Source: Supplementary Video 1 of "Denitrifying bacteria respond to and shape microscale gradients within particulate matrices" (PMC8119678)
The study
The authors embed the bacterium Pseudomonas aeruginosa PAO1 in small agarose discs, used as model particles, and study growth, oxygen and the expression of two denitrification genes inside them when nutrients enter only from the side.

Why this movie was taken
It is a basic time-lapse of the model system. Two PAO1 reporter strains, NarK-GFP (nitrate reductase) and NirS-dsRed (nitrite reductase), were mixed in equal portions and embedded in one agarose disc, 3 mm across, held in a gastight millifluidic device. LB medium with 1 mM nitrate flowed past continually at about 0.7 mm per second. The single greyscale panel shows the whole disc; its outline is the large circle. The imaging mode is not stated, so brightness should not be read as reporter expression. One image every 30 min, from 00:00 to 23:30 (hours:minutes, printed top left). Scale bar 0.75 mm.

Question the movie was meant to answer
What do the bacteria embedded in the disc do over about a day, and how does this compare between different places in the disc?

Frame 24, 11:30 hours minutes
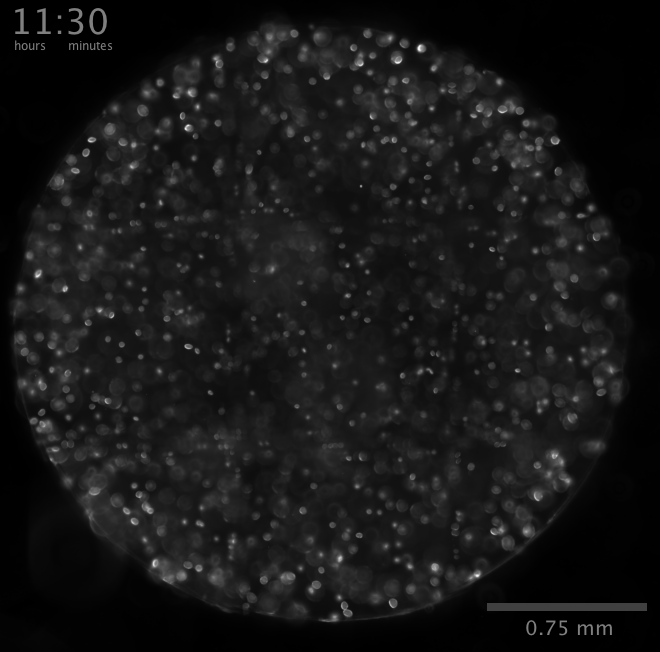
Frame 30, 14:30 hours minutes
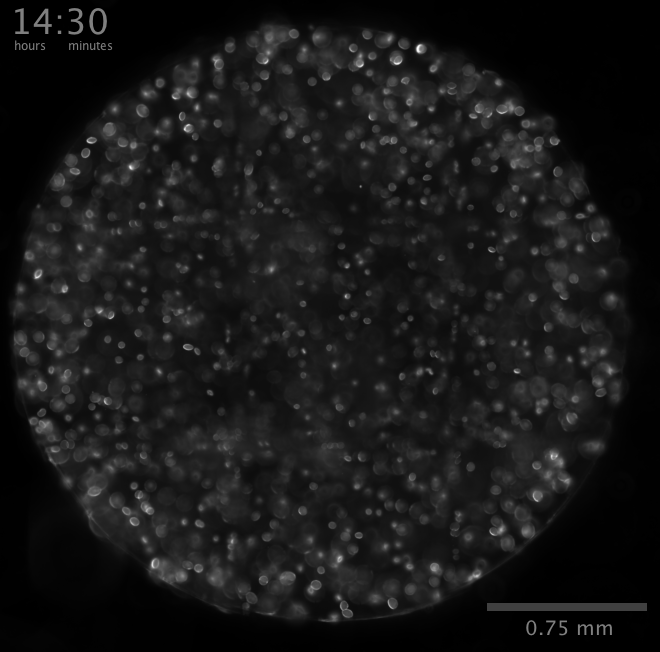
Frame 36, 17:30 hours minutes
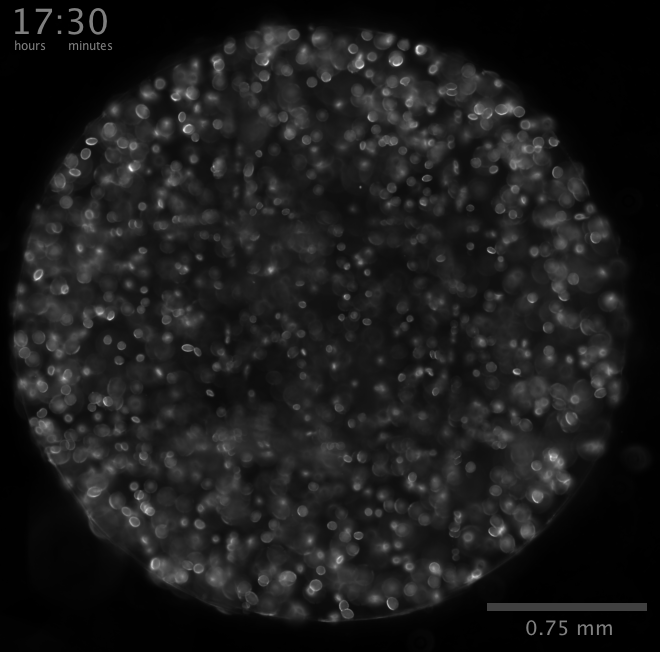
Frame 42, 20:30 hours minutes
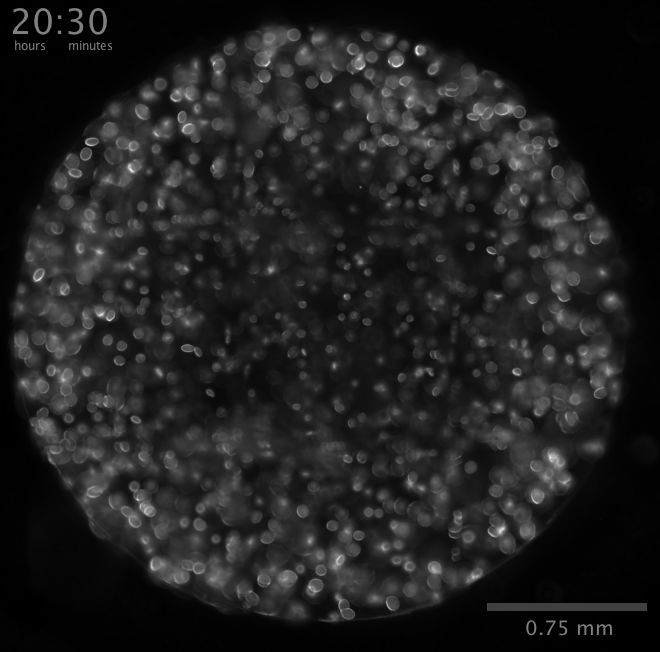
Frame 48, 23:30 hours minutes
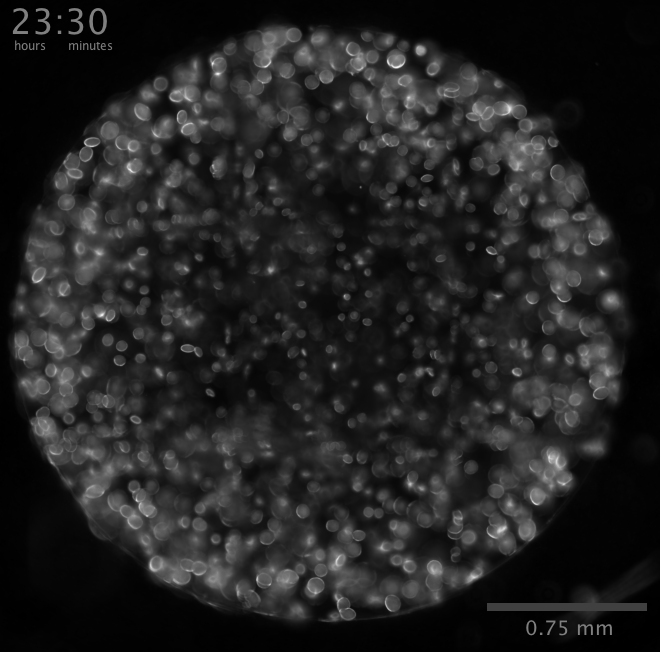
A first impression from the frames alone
A second inside-out arrest follows about nine hours of equal relative growth. Frames: central colonies hold at about 35 µm from about 17:30, mid-depth ones slow by 23:30, and outer ones keep widening. This repeats the geometry of the first stall, but it comes much later and shows no recovery. Inference: a second resource front may retreat, probably nitrate or usable carbon, so the disc would step through at least two supply limits in order. Nitrite build-up or a starvation response could also arrest the core.

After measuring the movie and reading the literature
Inner colonies slow first; most still grow
In one small gel disc of bacteria fed only from its edge, colonies near the centre slow from mid-movie and those farther out slow later, while many rim colonies keep growing; the authors already describe this supply shading, and most central colonies are slowed rather than stopped.

The cause cannot be tested in this movie: it has no oxygen or nitrate measurement, no comparison disc, and an unstated inflow oxygen level. What can be tested is where and when colonies slow.

The bacteria grow as fixed microcolonies fed only from the side. The first reader saw central colonies stop at about 35 µm from 17:30, mid-depth ones following and the rim carrying on. I followed 150 colonies with a fit that recovered known enlargements in synthetic colonies. The geometry is right. At 11:30-14:30 growth does not depend on depth (rho 0.10, p 0.23); by 20:00-22:30 it does (rho -0.49, p 2e-10), in every sector. Among colonies that were clearly growing, 25 of 26 in the core, 24 of 25 at 0.7-1.0 mm, 28 of 35 at 0.4-0.7 mm and 7 of 31 at the rim fell below half their rate. Half rate comes near 17 h in the innermost colonies and near 21 h at 0.4-0.7 mm, the later dates being loose.

Two details are wrong. Most core colonies do not arrest: 22 of 33 still enlarge late on, and median core volume gains about a quarter after 17:30. And growth is equal across depth for about five to six hours, not nine. One test is weak: at matched size, rim colonies are not clearly faster than core ones (n=10, p 0.07), although the inner three zones do differ.

The earlier stall is supported in brightness: 32 of 32 core colonies and 7 of 37 rim colonies brighten most slowly at about 4:30-7:30 and then resume. These colonies are near pixel size, so size was not measured.

The likely cause is respiratory shading, with nitrate as my preferred acceptor. The paper's anoxic discs grow larger core colonies with more nitrate, though little more above 400 µM. A single drawn-out oxygen loss remains possible, since oxygen in the paper's densest disc falls over much the same hours.

The source paper already reports the central point: colonies behind the expression wave stay small, those ahead expand, and O2 then nitrate uptake at the periphery is blamed. Alginate-bead work gives the same uniform-then-graded order. What remains new is modest: single-colony rates at 1 mM nitrate and a pause, recovery and second slowing in one disc. The next step is the one the first reader named: vary nitrate and LB strength separately, with oxygen and nitrate profiles in the same disc.

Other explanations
1. The late slowing is the oxygen front itself, not a second front (about 20%). For: in the paper's 10^6 cells/mL disc oxygen falls from about 8 h to 20 h (Fig. 1d), overlapping this slowing. Against: a core-first brightness pause at about 4:30-7:30 had already recovered (32 of 32 core colonies), as would suit an earlier oxygen loss. Untested, not excluded.

2. Usable carbon or amino acids run out (about 10-15%). For: LB also enters only from the side, and core radius responds weakly to nitrate above 400 µM. Against: nitrate alone did enlarge core colonies. Untested here.

3. Nitrite or NO build-up, or a starvation response (about 7%). Nothing in the movie bears on it; it may act together with shading.

4. Gel confinement or size-dependent slowing (under 5% as the whole cause). Against: size-matched inner colonies differ by depth, 0.0078 (n=23), 0.0148 (n=20, p 2e-4) and 0.0224 (n=19, p 1e-5) per hour from core outwards. But size-matched rim against core is only p 0.07 (n=10).

5. Optics: drift, focus, haze, display scaling (under 5% for the late slowing; higher for the first pause, which rests on brightness). Against: drift negligible; the fit allows free gain and offset; reversed frames and sharp-only colonies agree.

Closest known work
Nearest: PMC8119678 (source paper, opened): same strain and disc, core-first slowing, O2 then nitrate shading as stated cause. Differs: end-point discs, 40 µM nitrate, no tracking of the same colonies and no early pause and recovery.

PMC5818519 (opened): P. aeruginosa in alginate beads; anoxic beads with nitrate have uniform aggregates at 24 h but larger ones near the surface by 48 h, put down to depletion of bead nitrate. The same uniform-then-graded order. Differs: fixed samples, bead-loaded nitrate.

PMC5394317 (opened): alginate beads; aggregates larger at the edge, evened out by 100 mM nitrate. Differs: no live tracking.

PMC9769529 (opened): higher inoculum makes a metabolic measure peak and fall earlier. Differs: no nitrate, no single-colony rates.

Search hits not opened: PMC9123002, PMC11041763, PMC6156191.

Left as new: continuous single-colony rates at 1 mM nitrate, and an early pause with recovery before the late slowing, in one disc.

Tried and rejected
- A true arrest of the core: rejected as a general statement; 22 of 33 core colonies still enlarge late on. Eleven may have stopped.
- Nine hours of equal growth: rejected; about five to six hours.
- A sharp front speed: not claimed, as half-rate times at middle depths are loosely dated.
- 'Rim colonies outgrow core colonies at equal size': not shown (n=10, p 0.07).
- Half-maximum areas alone: same broad ordering but erratic for outer, overlapping colonies; kept only for diameters.
- Drift, swelling, size within the interior, and a one-sided flow effect: tested and rejected.
- Identifying the limiting resource from this movie: not possible.
- Searches for a live two-front growth record: none found, but they cover only PubMed Central titles and abstracts.

